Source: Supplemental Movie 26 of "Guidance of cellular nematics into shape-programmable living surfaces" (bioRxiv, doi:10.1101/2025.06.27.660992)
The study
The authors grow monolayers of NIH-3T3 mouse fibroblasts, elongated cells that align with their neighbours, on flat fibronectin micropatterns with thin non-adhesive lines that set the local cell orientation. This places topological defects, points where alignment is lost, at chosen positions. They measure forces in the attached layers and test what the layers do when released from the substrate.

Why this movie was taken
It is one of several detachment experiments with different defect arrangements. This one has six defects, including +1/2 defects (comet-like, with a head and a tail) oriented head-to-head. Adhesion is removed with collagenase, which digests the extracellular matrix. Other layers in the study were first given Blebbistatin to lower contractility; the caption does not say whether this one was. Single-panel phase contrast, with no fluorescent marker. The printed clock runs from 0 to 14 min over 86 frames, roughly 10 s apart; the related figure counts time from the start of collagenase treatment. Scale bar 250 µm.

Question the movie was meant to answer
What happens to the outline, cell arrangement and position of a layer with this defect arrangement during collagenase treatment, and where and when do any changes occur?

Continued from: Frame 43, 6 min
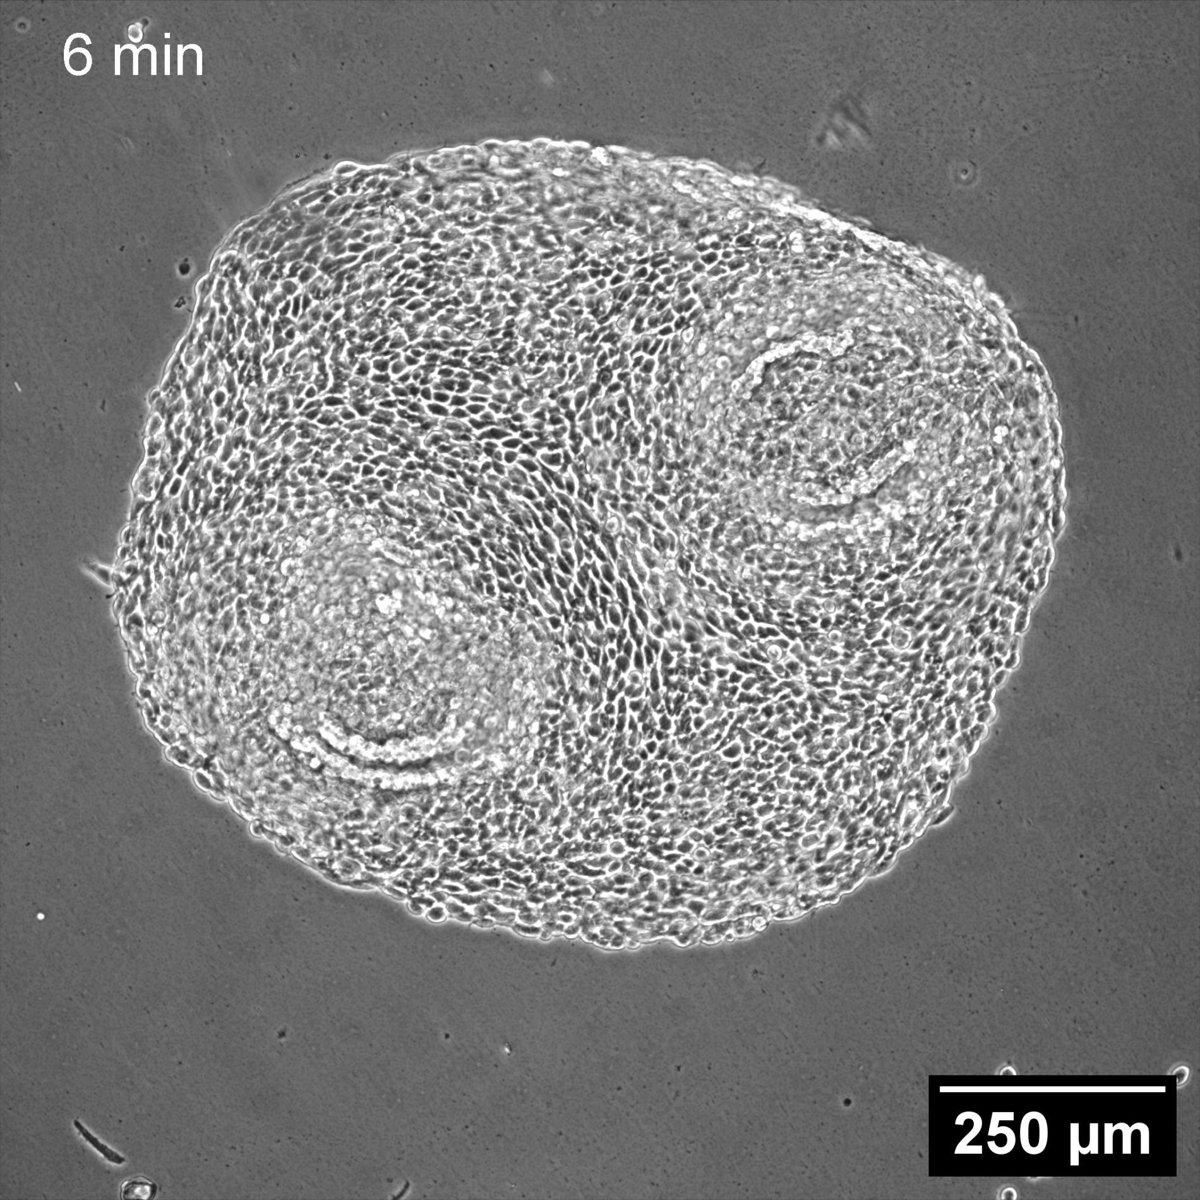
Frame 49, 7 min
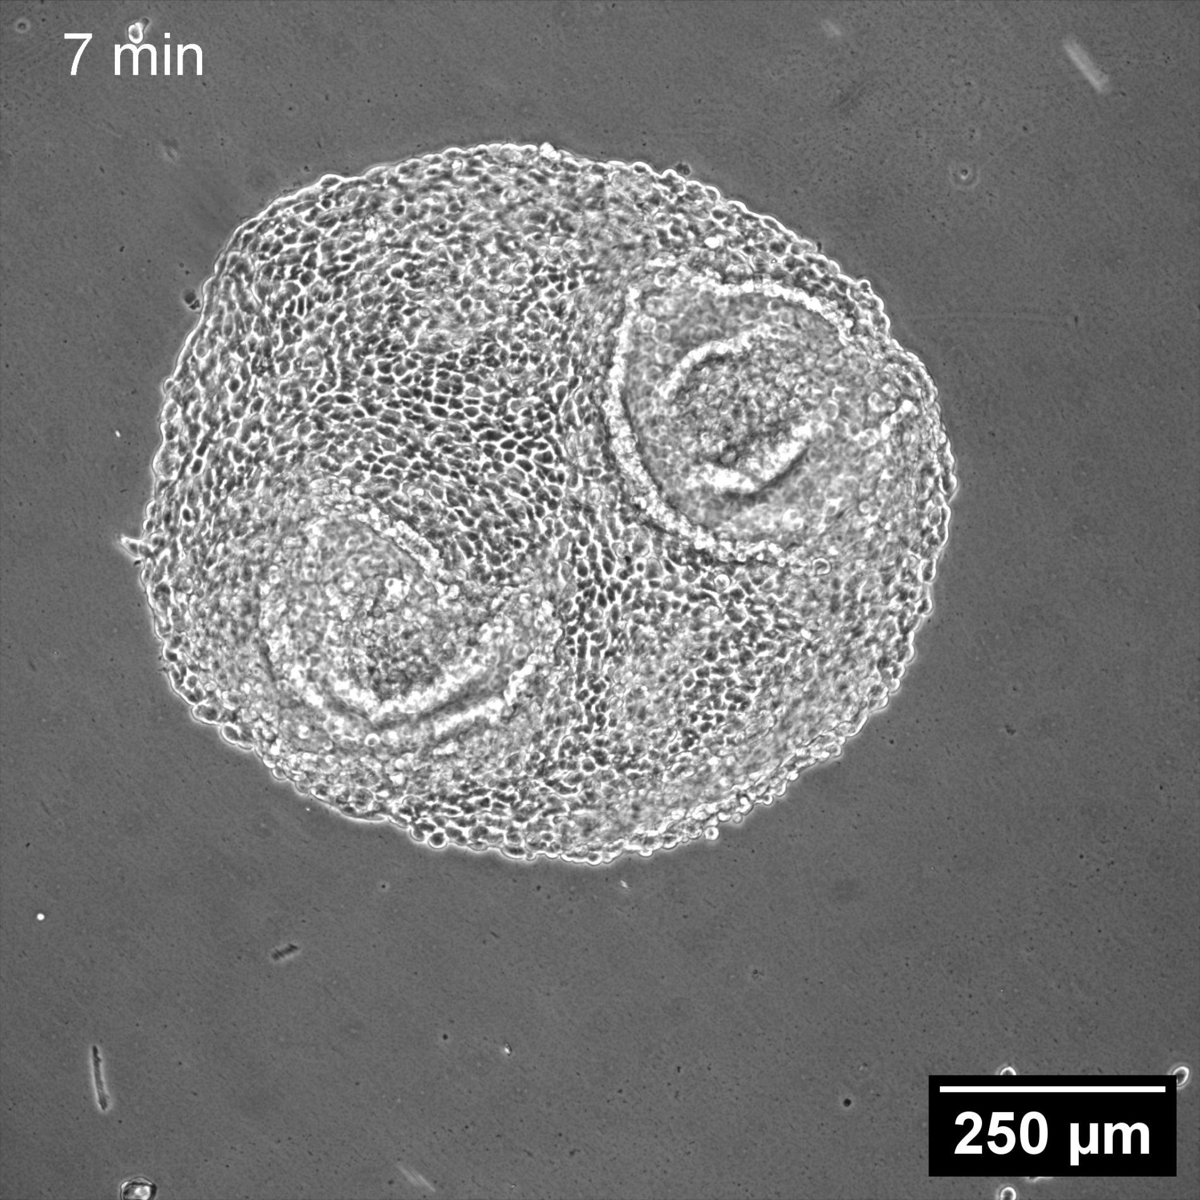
The fibroblast sheet is turning its two whorls into separate, nearly ringed bulges, so shape change now follows the defect pattern. The partial arcs grow into rims about 300 µm wide. The far whorl gains a sharp outer crease around its inner, waist-facing +1/2 head in the last 30 s or so, and the near whorl gains its own waist-facing arc. Hoop contraction of circling cells probably lifts each core, while the sheet buckles where the bulge meets the flatter waist. Whether they rise or sink remains unknown.

Contraction continues, slowing at the lower flank: the layer loses roughly a quarter of its projected area, partly through folding. The far core moves about 90 µm toward the waist, while the upper margin beside the near whorl hardly shifts, suggesting residual anchorage there. Waist cells shorten but stay in focus, and the trefoils become harder to read. The bright, straight far flank has rounded again, so the supposed curl was transient.

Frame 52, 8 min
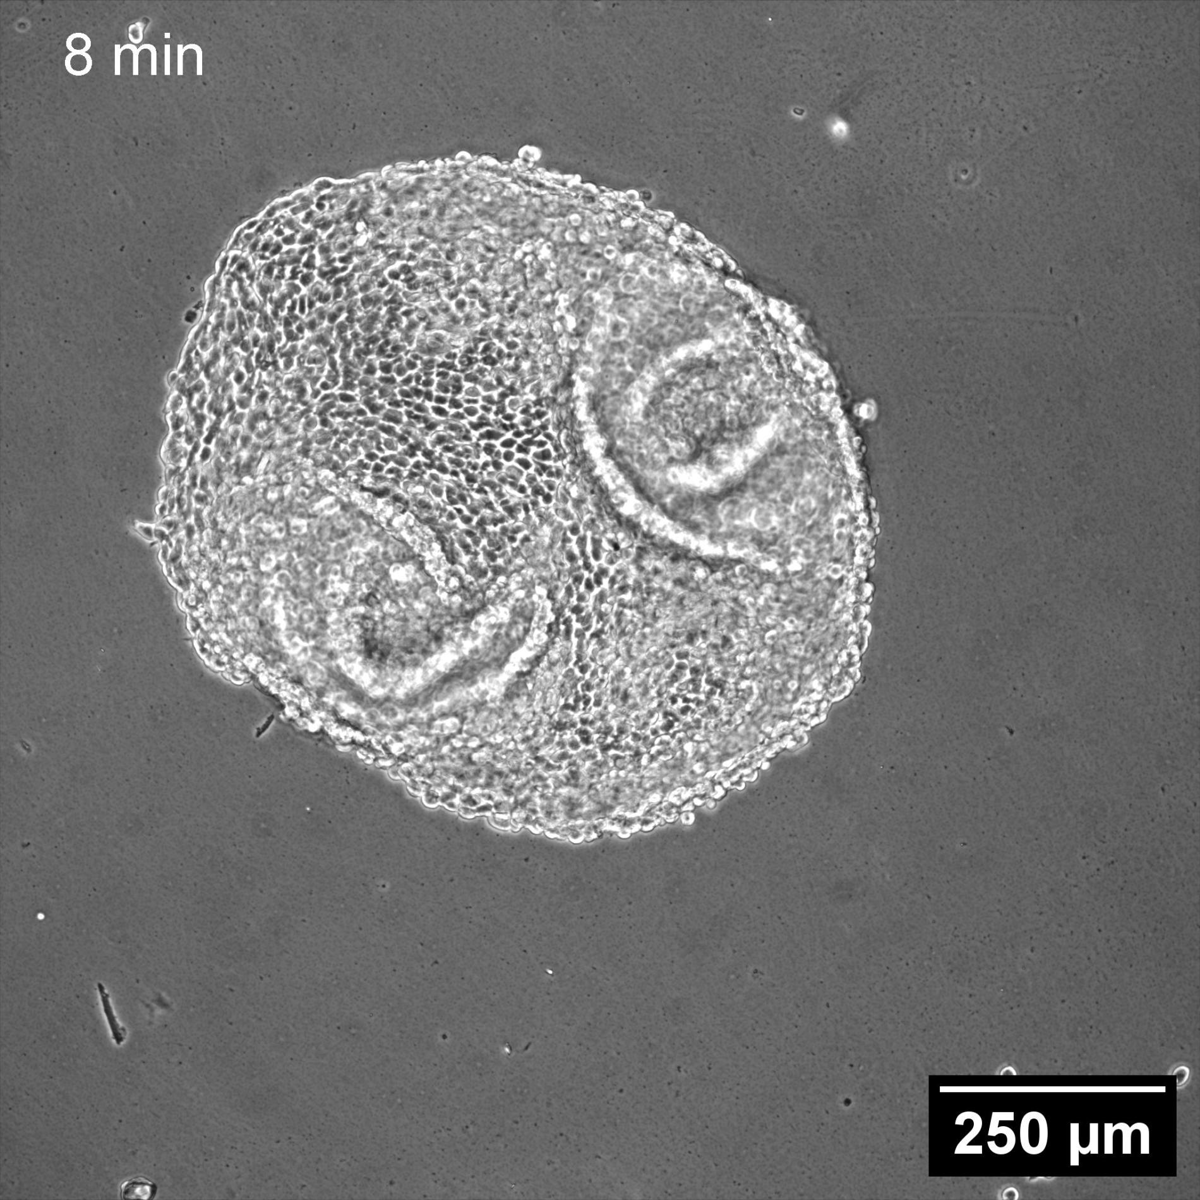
The released fibroblast sheet is now folding at its free edge as well as around its whorls, and the two deformations merge at the far whorl. Over about 30 s its outer margin moves in by roughly 90 µm, while the core moves only about 40 µm toward the waist, so the band between them narrows. The rim's outer crease approaches the margin until they form one thick, bright border, probably a curled or steeply tilted edge. Local contraction of margin-parallel cells would fit a purse-string effect, as would stronger contraction on one face of the sheet.

The near whorl follows: its creases sharpen and the lower margin beside it flattens inward, about 50 µm. Cells around both former trefoils blur, so lifting or thickening is spreading beyond the +1/2 heads. Only the waist and the flank beside the near whorl keep sharply outlined cells. That flank's margin still barely moves, strengthening the case for residual anchorage there.

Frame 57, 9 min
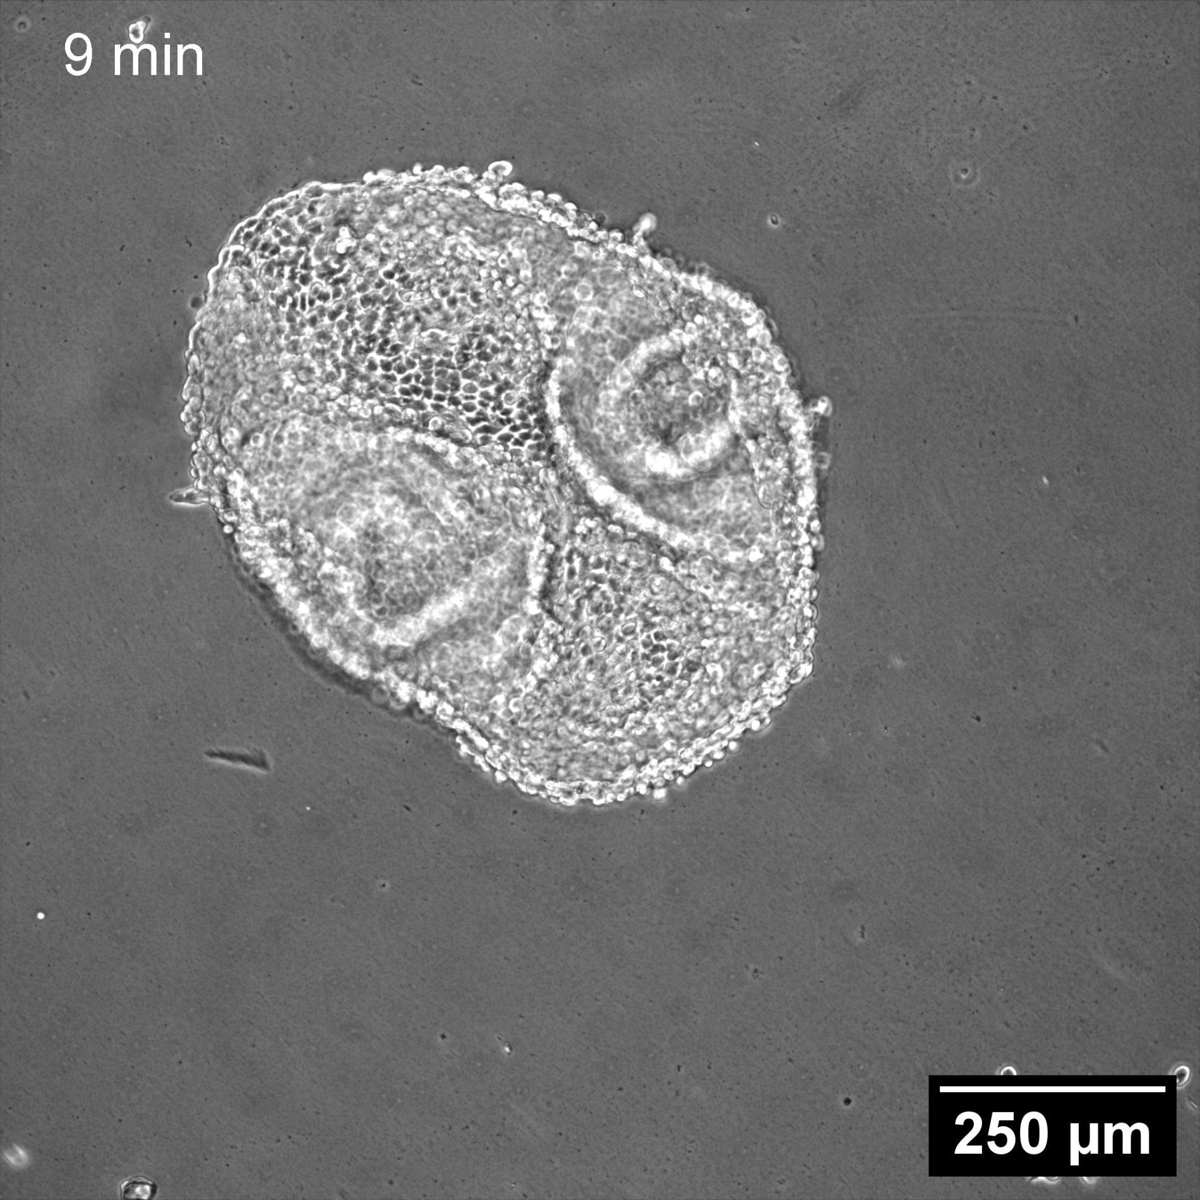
The two whorls have become neighbouring domes that close in on each other across the waist, and this supports buckling centred on the head-to-head +1/2 defects. The near whorl catches up: its inner arc fades while a new, wider rim appears outside it and sweeps around the waist-facing head, joining the short crease there. The bulge has probably recruited surrounding cells, and the blurred core suggests that it is still moving out of focus.

The margin beside the near whorl draws in roughly 80–90 µm and thickens into a bright border, as the far margin did. It meets the lower lobe at a new notch, so the sheet now bends differently around each domain. The inner crease of the far whorl closes to almost a full ring.

The two rims nearly touch, leaving the crosswise waist cells only a narrow neck between two islands of sharply outlined cells. Whether the domes actually push on each other cannot be seen. Projected area falls by about a fifth. The rest of the layer moves toward the upper flank corner beside the near whorl, which barely shifts and probably remains anchored.

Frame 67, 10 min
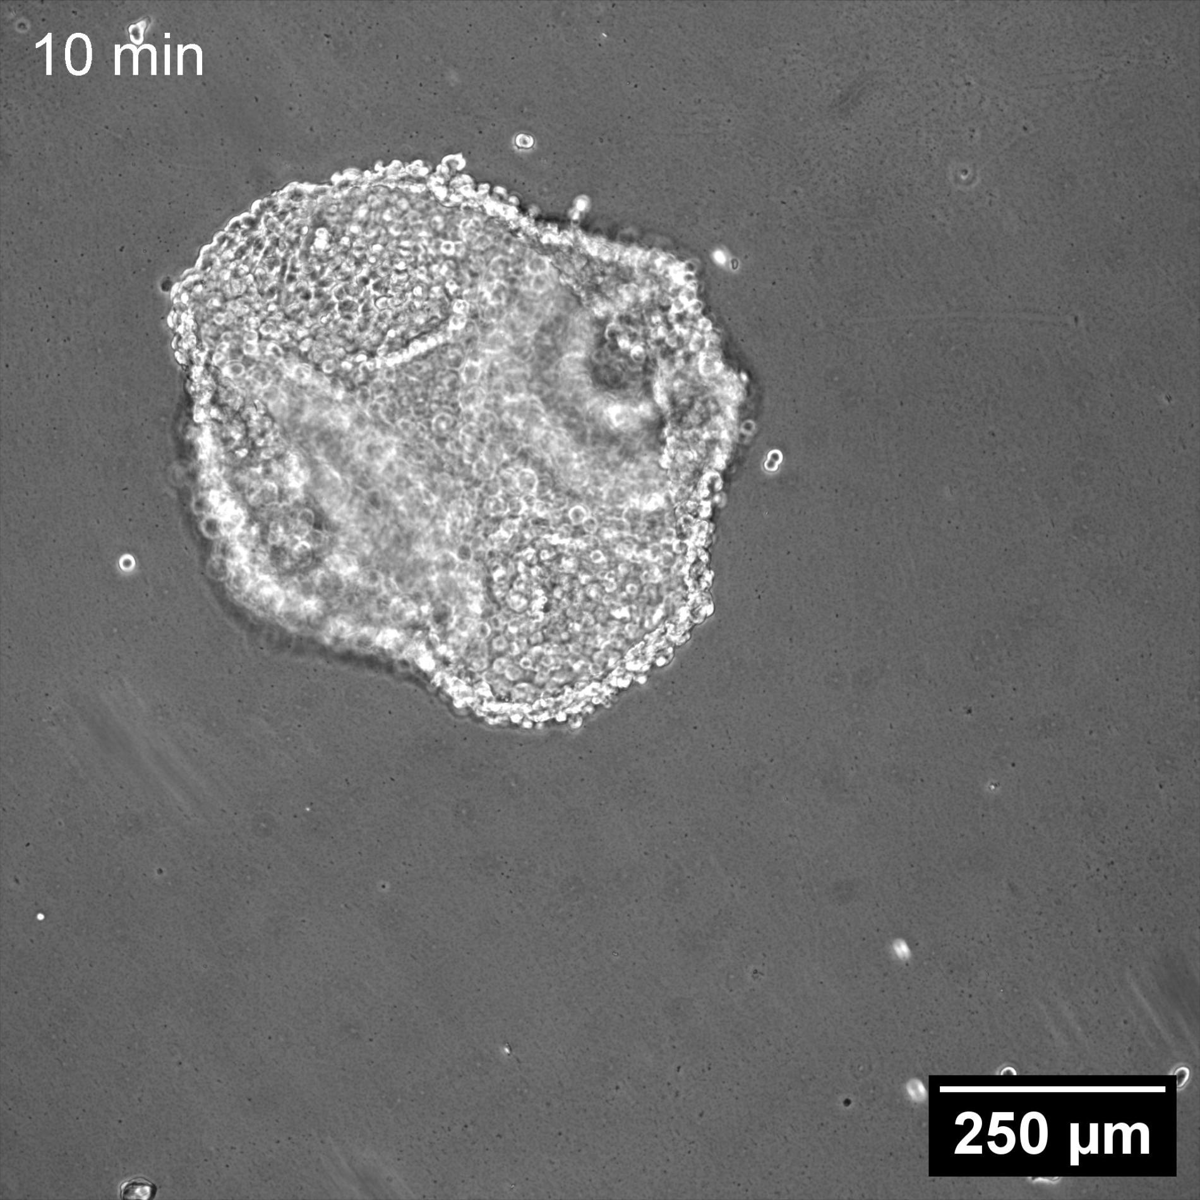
Most of the fibroblasts now appear to be losing their last flat adhesions: in both islands beside the waist, dark, polygonal outlines give way to small, round, bright cells. The flat cells persist only in the upper island, along its flank margin. That margin shifts by less than 10 µm, while its end toward the near whorl slides outward by about 25 µm. The anchored patch is therefore probably shrinking rather than gone, and the sheet gathers toward it: cells of the lower lobe travel over 100 µm in its direction. The far and lower margins draw in by 80–90 µm, steadily rather than by recoil, and the outline becomes lobed.

The domes are reorganising. Their waist-facing rims fade and the neck widens into a band of rounded cells. The far core darkens into a pit whose ring breaks open toward a kinked outer margin, and the near core shifts outward to its edge. Both domes may be tipping outward as the sheet curls, though focus changes could exaggerate this. A new crease appears midway and lengthens between the upper island and the waist, so folding now reaches tissue away from the +1/2 heads. Loose cells drift past; I cannot tell whether this layer shed them.

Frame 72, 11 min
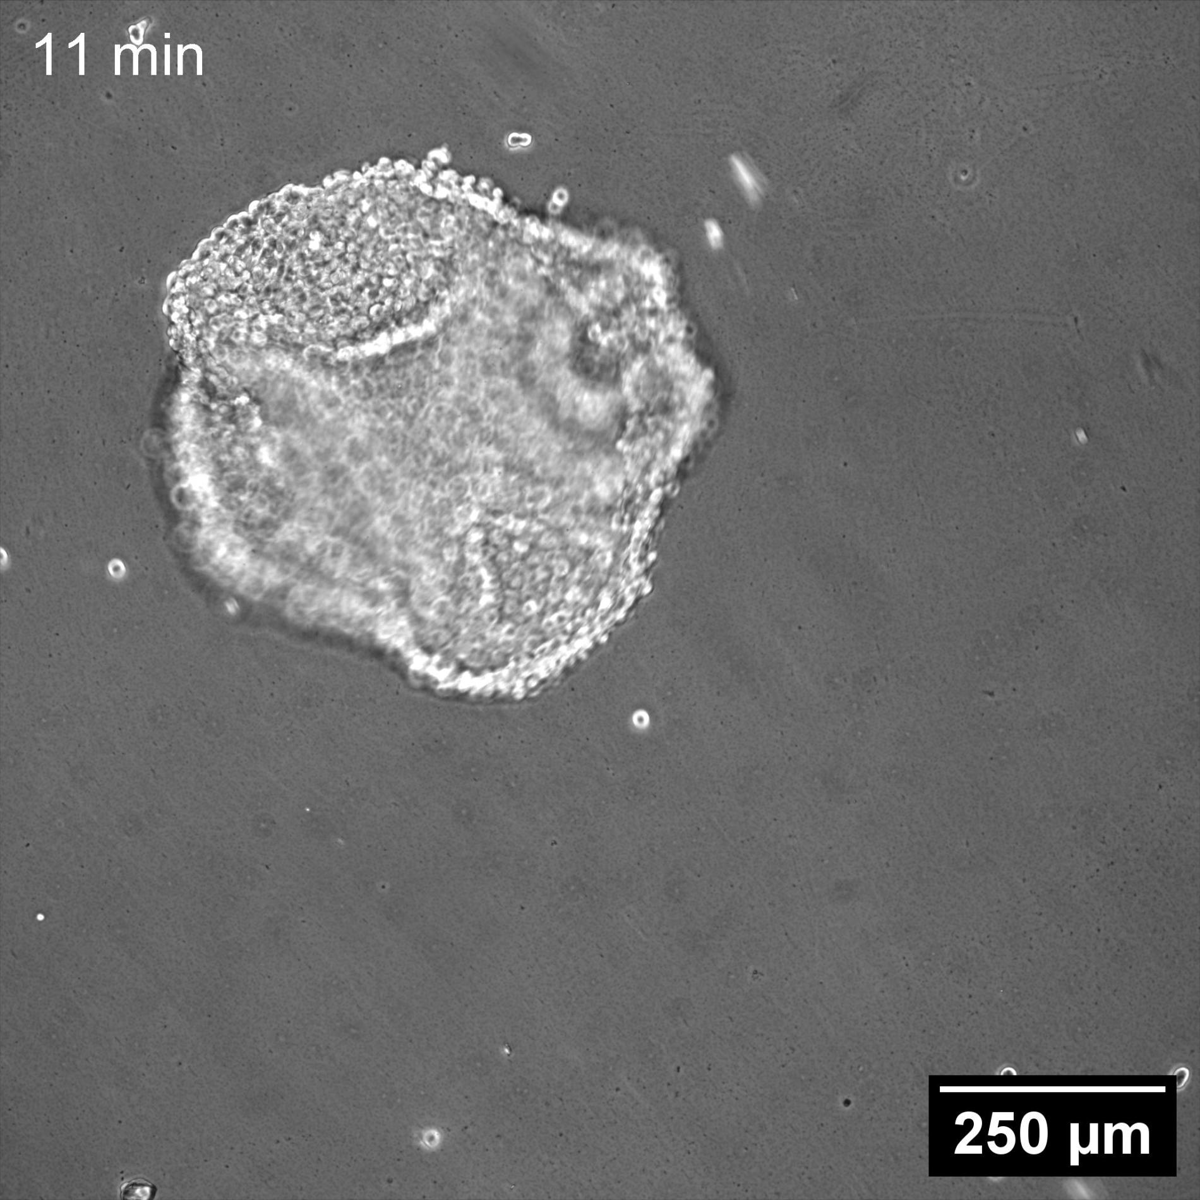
The released fibroblast sheet now swings as well as contracting, and the upper island is its hinge, probably through a remaining patch of adhesion. The flank margin there moves by only about 3 µm. Displacement grows away from it: the lower lobe sweeps about 50–60 µm toward the near-whorl side, fastest in the last 20 s or so, while the far margin draws in roughly 30 µm. The near whorl's margin moves outward somewhat, which shortening alone would not produce. Medium flow, visible in drifting cells, could be pushing a nearly free layer.

Folding also spreads on the lower side. Rows of bright cells form two short creases meeting at a corner on the waist side of the lower island, echoing the sharper crease bounding the upper one. Both former trefoil regions thus become bordered by folds. The upper island's cells are mostly small and rounded but stay in focus, with a few dark, flatter ones left beside the flank margin, where the hinge should be. The waist and both whorls blur, consistent with tissue tilting or lifting beyond the hinge.

